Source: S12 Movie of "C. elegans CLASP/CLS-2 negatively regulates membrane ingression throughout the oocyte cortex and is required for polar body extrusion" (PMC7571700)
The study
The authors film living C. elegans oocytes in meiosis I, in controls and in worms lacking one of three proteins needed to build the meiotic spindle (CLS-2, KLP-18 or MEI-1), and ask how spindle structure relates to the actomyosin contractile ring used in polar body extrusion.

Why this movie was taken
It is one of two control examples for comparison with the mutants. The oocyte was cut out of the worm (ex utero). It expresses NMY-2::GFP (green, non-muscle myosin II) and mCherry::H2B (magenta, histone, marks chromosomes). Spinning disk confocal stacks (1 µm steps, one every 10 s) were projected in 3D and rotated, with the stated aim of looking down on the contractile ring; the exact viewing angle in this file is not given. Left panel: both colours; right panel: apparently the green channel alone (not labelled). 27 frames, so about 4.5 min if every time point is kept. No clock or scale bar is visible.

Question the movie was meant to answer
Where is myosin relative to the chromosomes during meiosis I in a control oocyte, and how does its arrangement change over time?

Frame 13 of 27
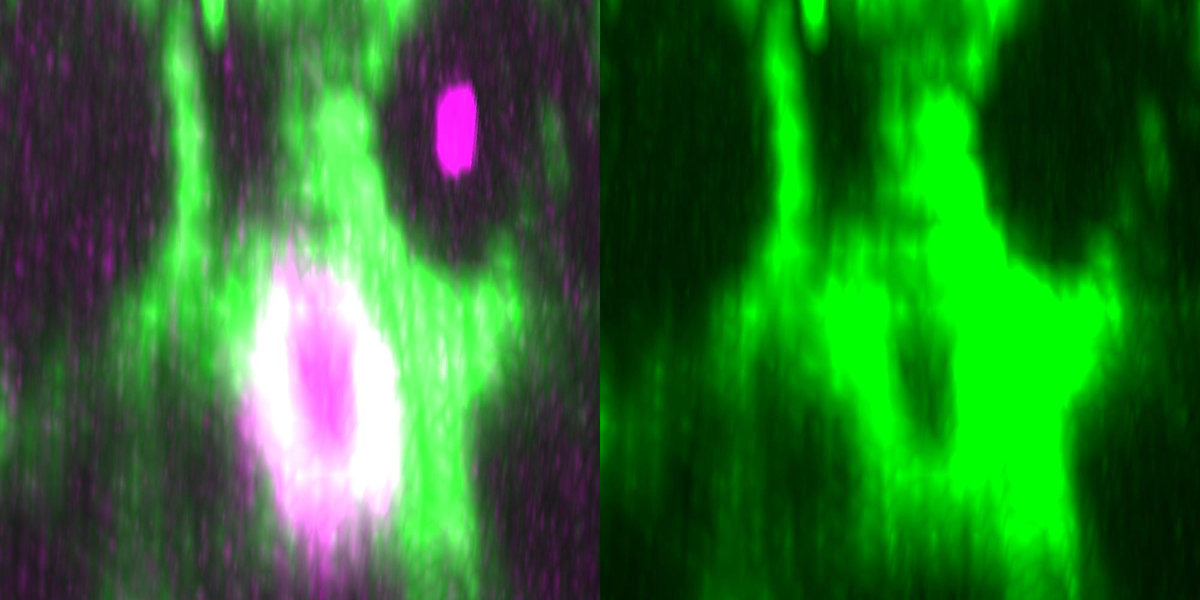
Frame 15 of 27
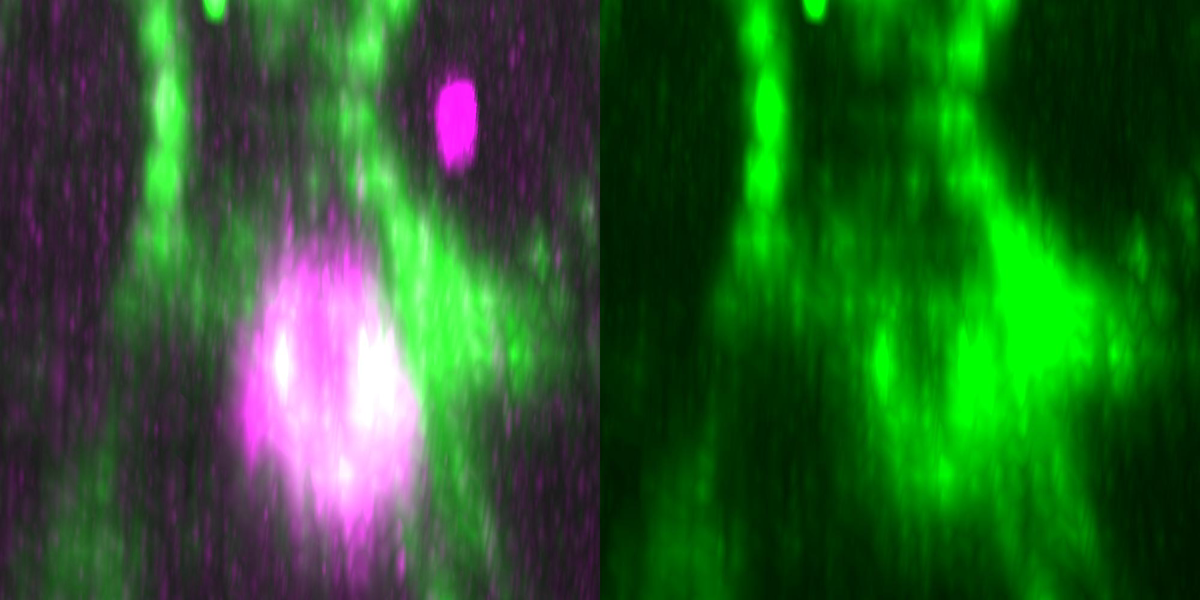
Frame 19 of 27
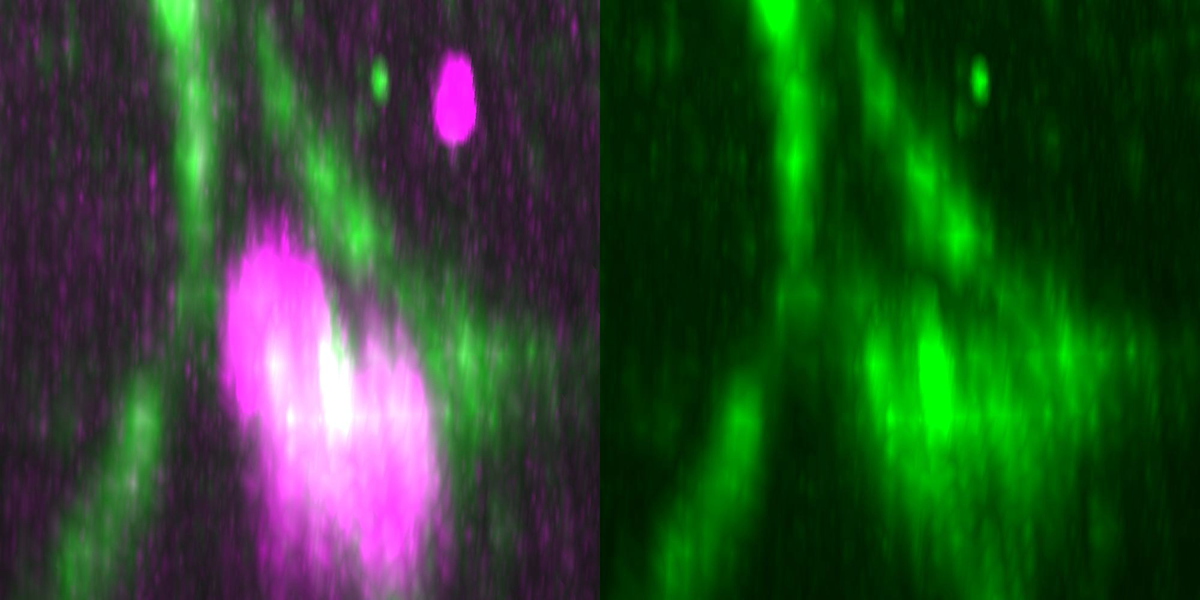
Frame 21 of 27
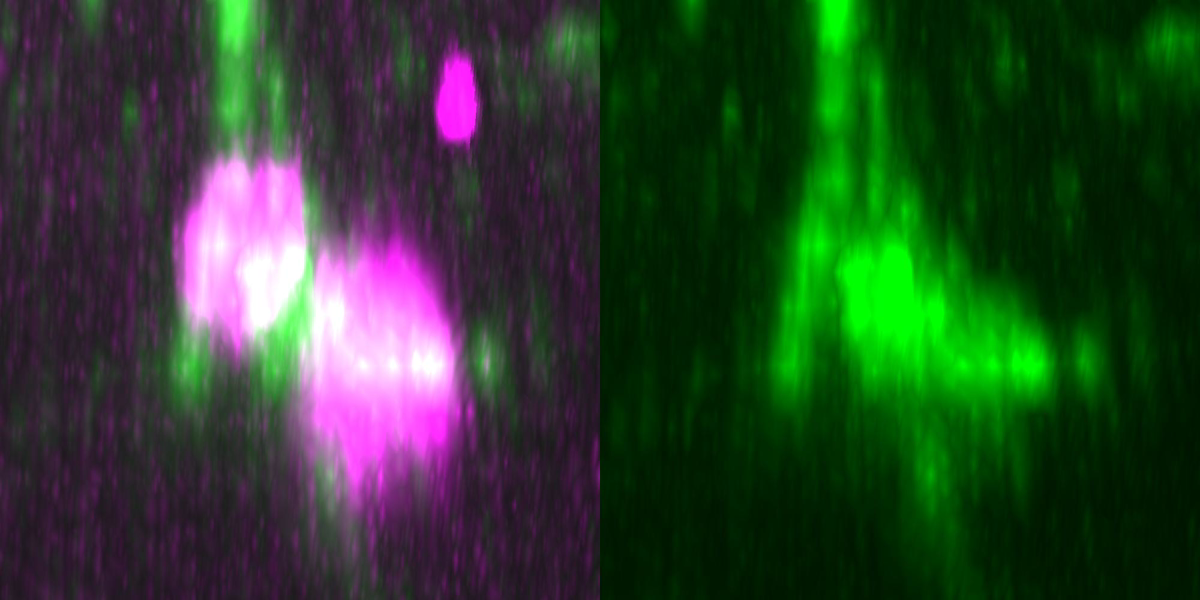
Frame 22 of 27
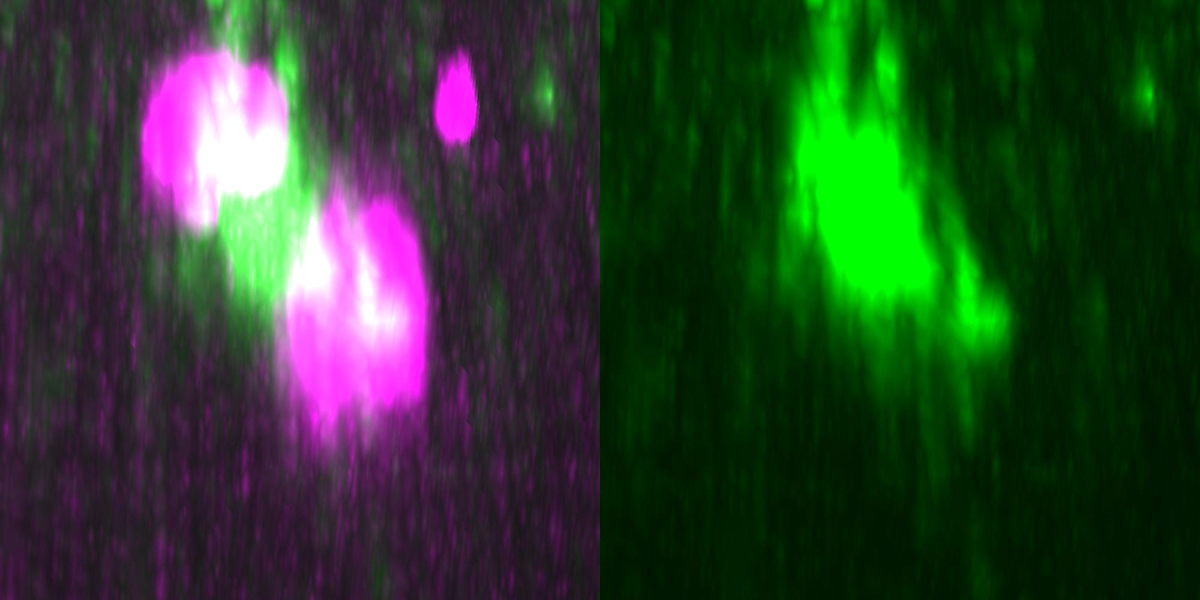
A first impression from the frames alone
Dense myosin fades while the ring is still open, then re-forms as a compact mass between the homologs. Seen: the saturated collar of frames 8-12 breaks down to two bars in haze by frames 18-19. Dense NMY-2 then returns as a patch in frames 20-21 and a thick mass in frames 22-24. Established: rings can lose material as they constrict, and this ring is known to become a tube. Inference: there may be two myosin populations or phases, a cortical ring that disassembles and a tube-building pool assembled near the midzone, rather than one ring that simply shrinks. Alternatives are compaction of the same myosin, or ring tilt changing the projected brightness.

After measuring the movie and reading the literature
Myosin around dividing egg chromosomes dims, then condenses
In this worm egg and in one of four other control eggs measured, the bright myosin collar around the chromosomes dims and a compact bright mass then appears between the two chromosome sets; whether that mass is the old myosin drawn together or newly recruited myosin cannot be settled from these movies.

What cannot be tested comes first. Whether later myosin is old or newly recruited needs unsaturated volumes and photoconversion. Neither exists here, so mechanism stays inferred.

Myosin II rings the spindle in C. elegans meiosis I, closes between the homologs and becomes a tube. The first reader saw the ring fade and a compact mass re-form, and suggested two myosin populations.

The local dip and return are real in the pixels: clipped pixels fall from 28,186 (frame 12) to 1,448 (18) and return to 14,580 (22), while a red fiducial stays steady. 'Still open' is only partly right: the dark hole is distinct to frames 13-14, then a hazy trough between bars.

Is it regrowth? In the main movie the centre gains 16 units from frame 19 to 22 while the surroundings lose 36. That suggests gathering-in, and arms and haze do fade as the patch thickens. But clipping undermines the budget: if the clipped pixels truly average 1.64 times the ceiling, the total is flat, and above that it grows. The main movie alone cannot decide.

S23 is unrotated and less clipped. Oocyte 2 repeats the dip and return: within 20 px 104k, 50k, 79k. Within 60 px it halves and stays flat, 147k to 143k, even with clipped pixels doubled. Against my reading, its 30- and 40-px sums do rise (69k to 102k, 92k to 112k), and falling cortex within 60 px could hide a gain.

The count limits the claim. The dip is clear in 2 of 5 control oocytes measured: this one and S23 oocyte 2. S23 oocyte 1 and S11 show no core dip; oocyte 3 dims and returns together with its chromosomes, so focus is suspect. In one klp-18 movie, without segregation, a dense mass forms, so separated homologs are not required there.

The paper pictures this oocyte in S7 Fig row 9: bright, dim, compact. Its text says rings become more prominent as they constrict and mentions no dip in the passages read. S19 Fig measures cortex, not ring. The nearest process known to me from an opened paper is constriction-coupled loss with inward flow in the embryo (PMC6063732). Dorn 2010 was unavailable.

Best account: partial loss, then compaction (about 55%); viewing geometry is a serious rival (20%), two populations possible (about 15%). What is left as new is a measured, variable dip in some controls. A single still can mislead about ring strength.

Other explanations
Two populations or phases, about 15%. For: genuine local dip and return in 2 of 5 control oocytes; 30-40 px sums rise in oocyte 2; clipping can hide a net gain in the main movie. Against: 60-px sum flat in oocyte 2; no core dip in 2 of 5 controls; in the one klp-18 movie opened (S15) a dense mass forms without chromosome segregation, which removes the need for separated homologs but does not exclude a midzone-like microtubule source.
Ring tilt, rendering or point-spread effects, about 20%. For: chromosome sets go from overlapping to side by side in frames 18-22 exactly when the signal returns; vertical streaking shows anisotropic resolution. Against: a dip also occurs in an unrotated movie, though oocyte 2 may also turn.
Focus or plane truncation, about 8%. Against in main: red fiducial steady, though it is not at the ring. Likely in S23 oocyte 3: NMY-2 peak 187, 38, 175 (frames 12, 31, 33) while chromosome area goes 144, 54, 177.
Bleaching or display rescaling, about 2%: neither predicts a local return with a steady fiducial.

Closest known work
Nearest opened: PMC7571700 (source). Same oocyte and same dip pictured in S7 Fig row 9; left as new is only the measurement of the dip and return and the statement that it occurs in some controls.
PMC10569601 (opened, passages): same lab; ring-centric NMY-2 views, control ring forms in early anaphase B and constricts; cortical network dissipates near its end. No two-phase ring in passages read; its S12 Fig of four controls was not seen.
PMC6063732 (opened, passages): embryo mitosis; constriction-coupled disassembly plus inward cortical flow. Same kind of process (loss plus gathering-in); differs in that per-length myosin rises exponentially, with no dip.
Dorn et al. 2010 (actomyosin tube in polar body cytokinesis requires anillin): not opened, not found by search; known through citation only, so it may already show this.

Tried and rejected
Panel total as proof against regrowth: downgraded after the clipping test. S23 oocyte 3 as the strongest repeat: rejected, chromosomes vanish and return with the myosin. S11 as a repeat: its 150-px sum dips 106, 71, 82 (frames 17, 29, 33), which could be a mild form, but its 60-px core stays 25-27. klp-18 S15: 150-px sum and clipped pixels also dip (21,241 in frame 15 to roughly 10,000, then 19,869 in frame 27), a partial dip-and-return without segregation, with the block dense by eye. Anillin S19: 60-px sum falls 26 to 16 and its values fluctuate, yet by eye it stays a dense block; so the tracked ROI sums respond to shape and centring too. S21 NMY-2::mKate2 shares its colour with histone and was not measured. Tracking before about frame 15 of the main movie jumps between neighbours; early claims rest on hull ROI and panel sums. Exact ring mass: impossible, both panels are clipped equally.

